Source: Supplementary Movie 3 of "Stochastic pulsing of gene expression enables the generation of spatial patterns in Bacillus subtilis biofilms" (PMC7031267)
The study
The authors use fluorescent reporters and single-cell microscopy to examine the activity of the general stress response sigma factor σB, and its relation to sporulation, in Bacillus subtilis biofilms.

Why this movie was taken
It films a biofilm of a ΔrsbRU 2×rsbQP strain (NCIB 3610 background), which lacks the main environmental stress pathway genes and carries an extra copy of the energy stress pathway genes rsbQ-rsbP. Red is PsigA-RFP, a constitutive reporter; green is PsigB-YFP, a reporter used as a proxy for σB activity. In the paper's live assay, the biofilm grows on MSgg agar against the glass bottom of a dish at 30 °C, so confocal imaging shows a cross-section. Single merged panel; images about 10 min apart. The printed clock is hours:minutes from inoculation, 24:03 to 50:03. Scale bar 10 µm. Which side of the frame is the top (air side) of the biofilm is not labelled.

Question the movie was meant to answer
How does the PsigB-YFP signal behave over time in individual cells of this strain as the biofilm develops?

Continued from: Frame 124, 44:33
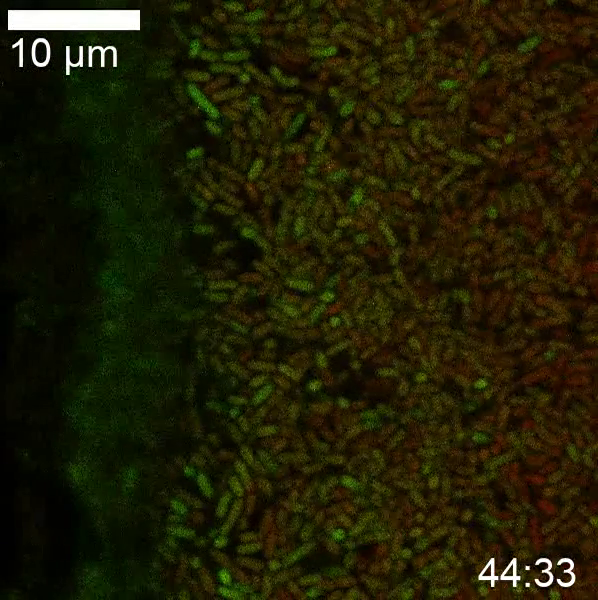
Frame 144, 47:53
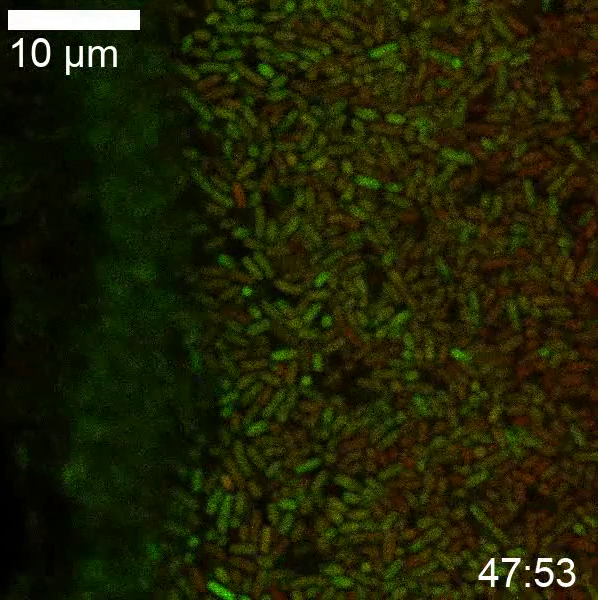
One edge cell now completes what looks like a full σB pulse. The long rod that rose from 43:13 stays bright to about 45:33, then fades steadily, losing about 40% of its YFP by 47:53. It keeps its rough place and orientation without obvious elongation or division, so growth dilution is unlikely. Its PsigA-RFP falls by about a quarter and its outline softens, so part of the fade is a focal change. The rest fits RsbW recapture of σB followed by turnover or bleaching of YFP.

Meanwhile the community's decline reverses: shared PsigB-YFP rises by about a fifth at every depth, from the edge to the deeper layers, while PsigA-RFP stays nearly level, so this is not a gain in light. Energy stress may be rising again, which nothing here reports directly. In the middle zone, an end-to-end pair, perhaps sisters, becomes conspicuous by 46:13, too fast to separate induction from movement into focus. One partner stays bright while the other weakens by 47:53, so even such close neighbours can diverge. A short RFP-rich rod near the edge, faint at 44:33, is clear again by 45:43 and stays YFP-poor, so fading of such a cell need not mean lysis. Rods also reshuffle into the dark space behind the edge, partly closing it, so that opening need not mean lysis either.

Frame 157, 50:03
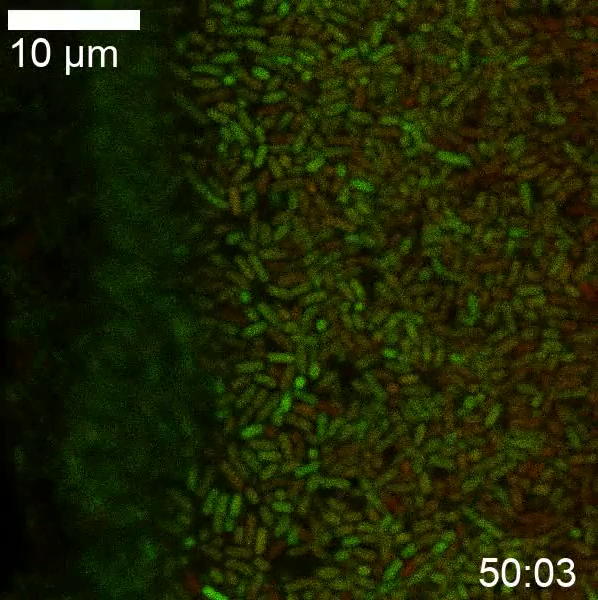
Single cells are still entering and leaving high σB reporter states independently as the recording ends, while the shared level keeps rising. Beside the interior dark gap, a rod near the shared PsigB-YFP level at 47:53 climbs from about 48:53 and is among the brightest by 49:43, with its PsigA-RFP level. The compact cell touching it, already bright, brightens further, but other rods packed around them do not. Gradual gain by traceable cells fits RsbQP-driven release of σB, although some tilting into focus is possible. Meanwhile a compact cell deeper in the middle zone fades over roughly an hour with little displacement, and a bright rod just above the rising pair drops toward the common level. A rod at the lower edge stays bright throughout, so high states differ in duration.

Shared YFP rises by about a tenth near the edge and about 15% in the deeper layers, while PsigA-RFP falls by about 5%. By 50:03 average YFP 15–25 µm behind the front nearly equals that at the edge, so the softer contrast is mainly a real gain of reporter in deeper cells. Increased σB activity there is the simplest reading, though slower YFP loss would look similar. Within this film, the reporter gives asynchronous pulse-like episodes above a shifting baseline, though its persistence and cell movement blur their true length.

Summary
In these *B. subtilis* cells, σB is held inactive by RsbW until dephosphorylated RsbV captures RsbW. With the environmental branch deleted and rsbQP duplicated, the energy-stress phosphatase RsbP and its partner RsbQ are the main known route to σB release. PsigB-YFP reports the outcome with delay, because YFP probably outlasts σB activity.

At 24:03 cells near the edge carried a modest shared YFP level, a few stood far above it, and deeper cells were RFP-dominated. Individual bright cells came and went until about 28:03. Shared output then fell to a low around 31:13–31:53, rose broadly and spread inward from about 32:53, and reached a plateau near 37–38 h. It declined mildly to about 44 h, then rose again at all depths. By 50:03 it was back near its plateau at the edge and above it in deeper layers, so the YFP gradient had almost flattened across the outer 25 µm. PsigA-RFP fell modestly over the last ten hours, so it exaggerates this change but does not cause it. Single cells rose and fell out of step throughout. The edge layer rearranged abruptly and lastingly at 31:33, probably mechanically; the apparent shift at 35:43 reversed in the next image and was a passing disturbance or change of imaged plane.

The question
The movie answers this partly. PsigB-YFP behaves as asynchronous, pulse-like episodes in single cells, above a graded baseline that itself shifts over hours. Three cells show a rise and fall nearly in place: a short rod near the edge (rising 35:53–36:53, back near the shared level by about 39:30), a middle-zone rod (up by 37:13, bright to 38:23, halved by 39:43) and the long edge rod (rising from 43:13, bright to about 45:33, much dimmer by 47:53). In each, RFP stayed fairly level during the rise. YFP later fell by about 40–55%, and RFP by about a quarter, so focus explains only part of the fade. A further rise occurs at 48:53–49:43. Bright cells beside dim neighbours at 24:03, 37:53 and 50:03 show heterogeneity, while 31:53 shows the low baseline. Some cells stayed bright for an hour or more. Tilting, bleaching and slow YFP loss prevent reliable pulse durations or frequencies, and repeated pulses in one lineage were not established.

In the companion ΔrsbRU film without extra rsbQP, a tracked cell also pulses repeatedly, with peaks near 23, 36 and 44 h, so duplicated rsbQP is not required for pulsing; one tracked cell cannot show whether it changes pulse rate or size. Earlier work disagrees on how σB answers energy stress: independent pulses of about an hour have been described [PMC10431680], but a microfluidic study saw one transient response and almost no later pulses [PMC5542698]. This film resembles the first.

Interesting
The shared baseline dipped near 31 h and then rose over several hours, separately from single-cell episodes. A similar dip near 31–32 h and later rise appear in the companion ΔrsbRU close-up, while the wide ΔrsbRU view shows a steady rise without a dip. The change is thus probably not specific to this strain, and its cause could be community energy state or local conditions at the imaged spot. Measuring an ATP sensor alongside PsigB-YFP, and altering carbon or oxygen supply, would test it.

A few RFP-rich cells stayed YFP-poor beside brighter neighbours, and some vanished, for example at 38:13–38:43 and 41:23–41:33. They could be a distinct physiological state, or lysing. The low YFP is clear, but lysis is a weak guess, because one such rod near the edge became faint by 44:33 and clear again by 45:43. Z-stacks with a membrane-integrity dye and differentiation reporters would distinguish these.

The front lies about 8 µm further back at 50:03 than at 31:53, with a broad hazy zone outside. Deep cells did not move back with it, so the back-and-forth sample displacements of about 1 µm do not explain it. Edge cells may be drawn back or lost from the plane through drying, matrix movement or lysis. Fiducial beads, labelled matrix, matrix mutants and humidity control would test it.

